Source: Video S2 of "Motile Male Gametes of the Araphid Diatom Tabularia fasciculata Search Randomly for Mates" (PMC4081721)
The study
The authors mix parent clones of this marine diatom to induce mating, record time-lapse videos of the non-flagellated male gametes, which move by pseudopodia, and analyse their paths with and without a receptive female gamete nearby. Female gametes stay in maternal thecae attached to the well bottom.

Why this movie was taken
It is the example with a receptive female present; a companion video shows the female-absent condition. Live, unstained cells are seen by light microscopy, with no fluorescent marker. Main view: 20x objective, scale bar 50 µm. The red circle marks the starting position of the tracked male gamete. Inset, lower left: 10x field, scale bar 100 µm, with the receptive female labelled; she lies outside the main view. A 10x reference image was taken just before recording. The original has 50 frames, 15 s apart (about 12.5 min); this file has 13 frames, so their spacing is uncertain. The clone pair is not stated for this video.

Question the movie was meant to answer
How does a male gamete move when a receptive female is present, and does her position affect its path?

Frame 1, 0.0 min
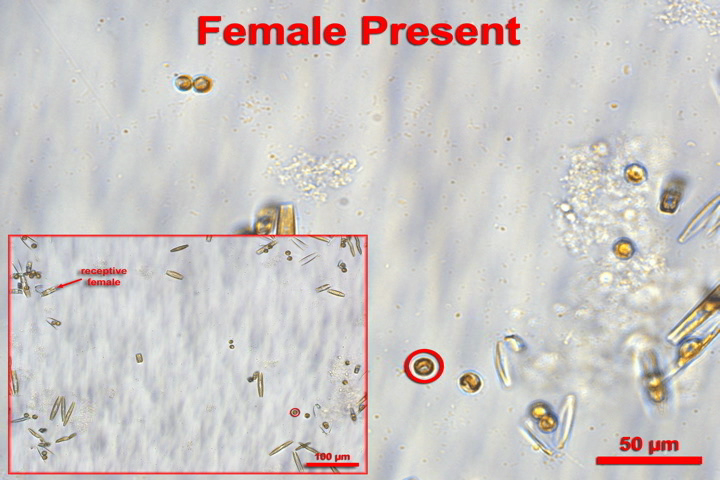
This is a mating culture of *Tabularia fasciculata*, a diatom whose eggs stay put while its sperm-like cells crawl. Diatom gametes are formed by meiosis. Here the female gamete remains in her silica theca on the well bottom, so contact depends on the male gamete, a naked cell with no flagellum that moves by pseudopodia. Such extensions probably stick to a surface and pull the cell along, though how they generate force is unknown from this view.

Several round, wall-less cells about 10 µm across, packed with golden-brown plastids, are probably free male gametes. Some sit in pairs, one pair beside gaping, empty valves, as expected if a gametangium released two gametes together. Nearby thecae still hold contents, and granular material surrounds some cells.

The circled gamete is compact and rounded, with no pseudopodium resolved, although a thin one could be missed at this magnification. By the inset scale, the receptive female is roughly half a millimetre away, about 50 gamete diameters, on the side away from the neighbouring theca cluster. Contact cannot guide it at that range; a diffusible cue could. The test is whether its path wanders or becomes biased toward her. One frame shows neither movement nor response.

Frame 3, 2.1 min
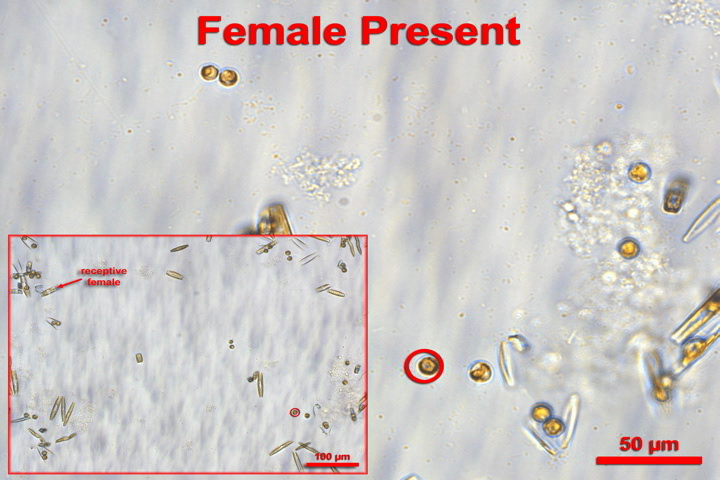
Male gametes are already moving, but not yet toward the receptive female. The circled gamete advances only about as far as the nearby empty valves and debris shift, so most of its displacement is drift of the whole field and it has made little or no net progress. Its neighbour truly moves: beyond that drift it travels about 6 µm, and its plastids change orientation, so the cell turns as it goes. The distant pair travels about one cell diameter, away from the female's side, while its two cells pivot around each other and stay together.

Different speeds and directions among nearby cells rule out a uniform current and support the earlier guess that these are motile gametes. At the end, a fine pale fibre about 7 µm long points out from beside one of the two gametes between the gaping valves; it was not there a minute before and is probably a pseudopodium. Similar but unresolved ones could both turn and shift the other cells, though local flow or rolling remains possible. The tracked gamete may still be resting or extending anchors, and any cue from the female, if it has arrived, has not visibly biased these paths.

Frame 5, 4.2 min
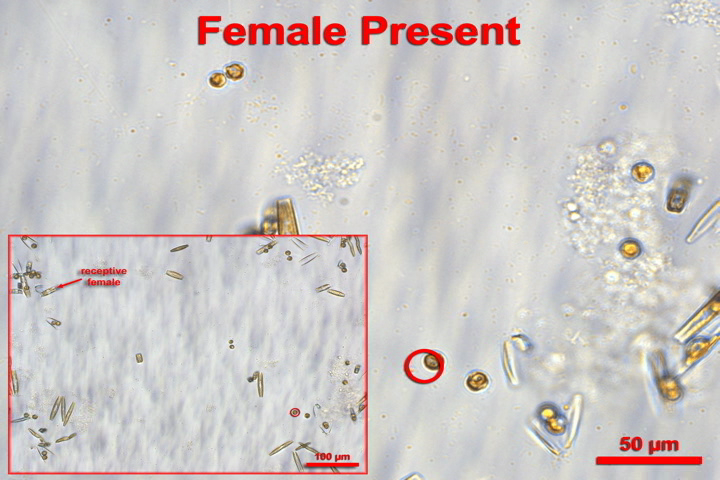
The male gametes are still making short, local moves, and nothing yet shows pursuit of the female. After allowing for the slow drift of valves and debris, the tracked gamete has moved only about 2 µm, a fifth of its diameter, mostly in the first minute. Part of that step points toward the female's side, but it is too small to call attraction. Its neighbour reverses: it covers about 6 µm, roughly across the direction to her, and so undoes its previous move and ends where it began, while its plastids again change orientation.

The distant pair stays together but swings its axis by roughly 50°, with its midpoint moving out and then nearly back. That weakens my earlier reading of steady travel away from her. The two cells beside the empty valves also rearrange until they overlap, and the fine fibre near one of them is gone. Out-and-back moves with little net travel would fit pseudopodia repeatedly attaching, pulling and releasing, although no pull is seen, and passive rocking could contribute. If a cue has reached these cells, it has not yet organised their paths.

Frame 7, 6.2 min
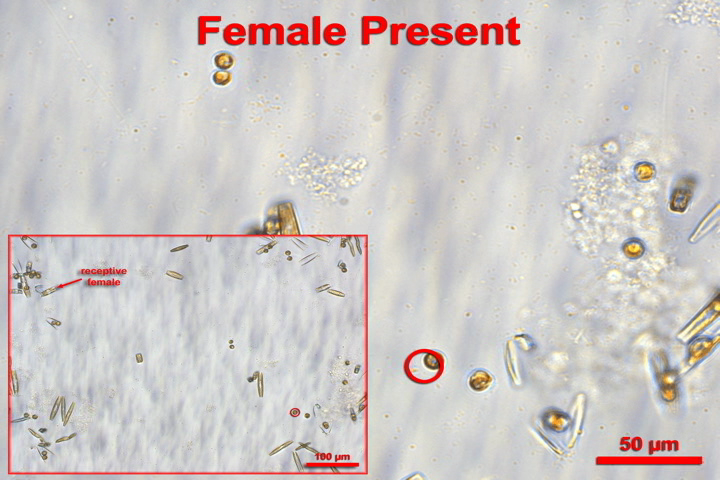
The male gametes are still mostly turning in place, with only the first hint of bias toward the female. The tracked gamete stays compact and nearly fixed in view while the valves and debris around it drift on. Relative to them it has slipped roughly 2 µm, broadly toward her side. That repeats the sign of its last step, but is near the limit of drift correction, so it may be chance or weak pulling. Its neighbour barely travels, though its plastids reorient again.

The distant pair swings its axis by about 75° and shifts roughly 5 µm, partly toward her, nearly all in the first minute; then it largely pauses. This burst and rest would fit pseudopodia gripping, pulling and releasing, although none are resolved. The two cells between the gaping valves now share one rounded outline, probably because one lies over the other; nothing here shows fusion. Directed approach remains undemonstrated.

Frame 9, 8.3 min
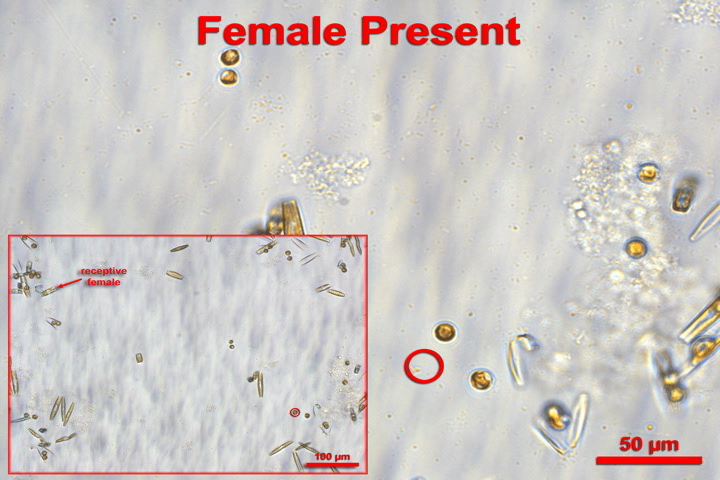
The tracked male gamete has broken out of its near-rest into a real run, but mostly across the direction to the female. Relative to the valves, it travels about 15 µm, roughly 4 µm in the first minute and 11 µm in the second, leaving its starting circle with only about 3 µm gained toward her. This weakens the hint of bias I saw earlier; the run could be undirected search.

Its neighbour stays put yet briefly extends a projection about 3-4 µm long, pointing across the direction to the female, neither toward her nor away, which is gone by the end. This is the best candidate yet for a pseudopodium joined to a cell, and its loss would fit retraction, although no pull is visible. The tracked gamete may be hauled by thinner ones; a uniform current would have moved its neighbour too.

The distant pair swings out and back, ending slightly farther apart. A straight, pale fibre about 20 µm long lies close to its nearer cell at the end. It could be a long pseudopodium, but it cannot be traced to either gamete. The two cells between the valves separate visibly, then overlap again, supporting overlap rather than fusion.

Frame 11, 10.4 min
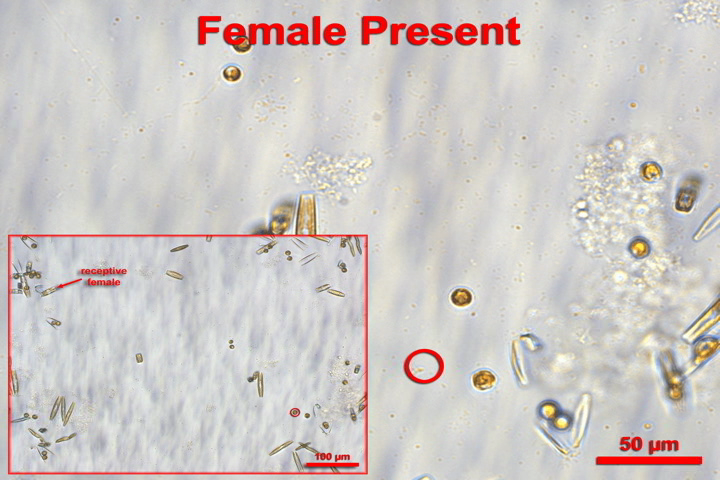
The tracked male gamete keeps running at a near-steady pace, still across the direction to the female rather than toward her. Relative to the valves, it covers about 20 µm, roughly one cell diameter each minute, yet gains only about 2 µm on her. It largely holds the heading of its previous run, which favours persistent undirected search over a climb along her cue, though one path cannot settle it. A speck that it passes within about 10 µm only follows the field drift, which argues against local flow; pseudopodia too thin to resolve are probably still pulling. The close neighbour turns its plastids without travelling far.

The distant pair comes apart: one cell moves about 9 µm, most of it in the first minute, while its partner hardly moves, opening a clear gap of some 7 µm. Their earlier pivoting may have been tugging against a sticky contact that has now given way. The two gametes between the valves now show distinct outlines throughout, confirming overlap rather than fusion.

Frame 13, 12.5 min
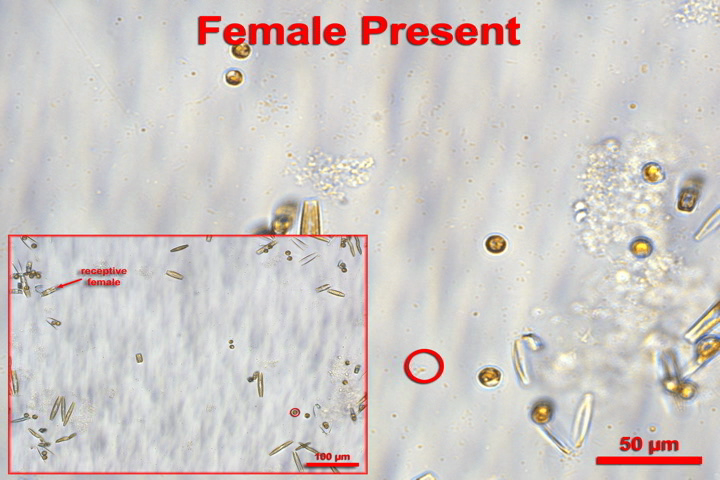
The tracked male gamete speeds up and keeps its heading, still across the direction to the female. Relative to the valves it covers about 32 µm, some 16 µm each minute, roughly 1.6 times its earlier pace, and loses roughly 3 µm on her. It is now about 70 µm from its start and scarcely nearer, so the movie favours persistent undirected search over attraction at this range; one path cannot exclude a cue acting closer in. In another araphid diatom, males also wander at first and head straight for an egg only at close range [PMC3202595].

The close neighbour turns angular, with a blunt corner facing away from her, then moves 4-5 µm toward that side and rounds up. That order fits a pseudopodium gripping and pulling.

I was wrong that the distant pair's contact had given way for good: one cell swings in by almost 20 µm until they touch, then returns almost to where it was. An unseen tether may link them, though independent crawling could do the same. The two gametes between the valves first part, then again show one outline with a dark rim behind it, now at the outer end of one valve on the female's side. It is larger than a single gamete and about the size of their earlier overlaps, so one most likely lies over the other again; fusion or departure cannot be excluded.

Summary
In this mating culture, the female gamete stays in her theca, so mating depends on naked male gametes crossing the well bottom. They lack flagella and are known to pull themselves along by pseudopodia. This view mostly does not resolve them, apart from one short projection and a few fine fibres that each appear in a single frame.

From 0 to about 6 min, the tracked male barely moved once field drift is removed. It then ran about 15 µm by 8.3 min, 20 µm more by 10.4 min and 32 µm more by 12.5 min, reaching about 70 µm from its start and still moving. Its neighbour went out about 6 µm and came back by 4.2 min, then mostly turned on the spot, extended a brief projection around 7 min and shifted 4-5 µm near the end.

A distant pair pivoted throughout, opened a gap by 10.4 min, briefly touched again, then parted. Two cells between empty valves alternately overlapped and separated; only one outline is clear at the end. Such unlike behaviour among nearby cells points to self-powered movement rather than a shared current. No male in view came near the female.

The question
The movie answers partly. With a receptive female roughly half a millimetre away, the tracked male first rested (0-6.2 min), then ran persistently on a gently curving path (6.2-12.5 min). Her position had no visible effect: the run lay almost perpendicular to her direction, and about 70 µm of travel brought it only about 3 µm nearer. The distant pair ended farther from her.

In the companion female-absent movie, the tracked male also rests for about 2 min, then ends about 80 µm from its start, by a more back-and-forth path of at least 170 µm. So a female is not needed for a male to travel this far; the straighter path here cannot be credited to her from one cell each. This favours undirected search at this range, as in another araphid diatom whose males wander at first, head straight for eggs only at close range, and make no net movement toward females about 1 mm away in a separate compartment [PMC3202595]. It cannot exclude attraction closer in, a cue that had not arrived, or a cue altering speed or persistence. A static inset and uncertain frame spacing also limit the answer.

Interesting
1. The tracked male switched from near-rest to an accelerating run (6.2-12.5 min) while its neighbour stayed within a few micrometres. Males may alternate between resting and searching, or mature at different times. The switch is clear, its cause unknown. Long tracking of many males of known release time, with and without female-conditioned medium, would separate these.

2. The distant pair pivoted, separated, rejoined and parted again. A thin tether or shared pseudopodium may link them, perhaps left from a common gametangium; none was seen between them, and independent crawling could mimic it. A straight fibre about 20 µm long lay near one cell at 8.3 min, but could not be traced to it. In the companion movie similar fine fibres do join a gamete, so such threads can show at this magnification. High-magnification imaging with a membrane dye, or cutting the gap with a laser, would test it.

3. The cells between the valves stayed there for over 11 min, then showed one outline at the outer end of a valve. Adhesion to the valves may delay dispersal. Retention of both is well supported through 11.5 min; the last outline is larger than one gamete and matches their earlier overlaps, so both are probably still there, but fusion or departure is not excluded. Focus stacks with a nuclear stain would tell.

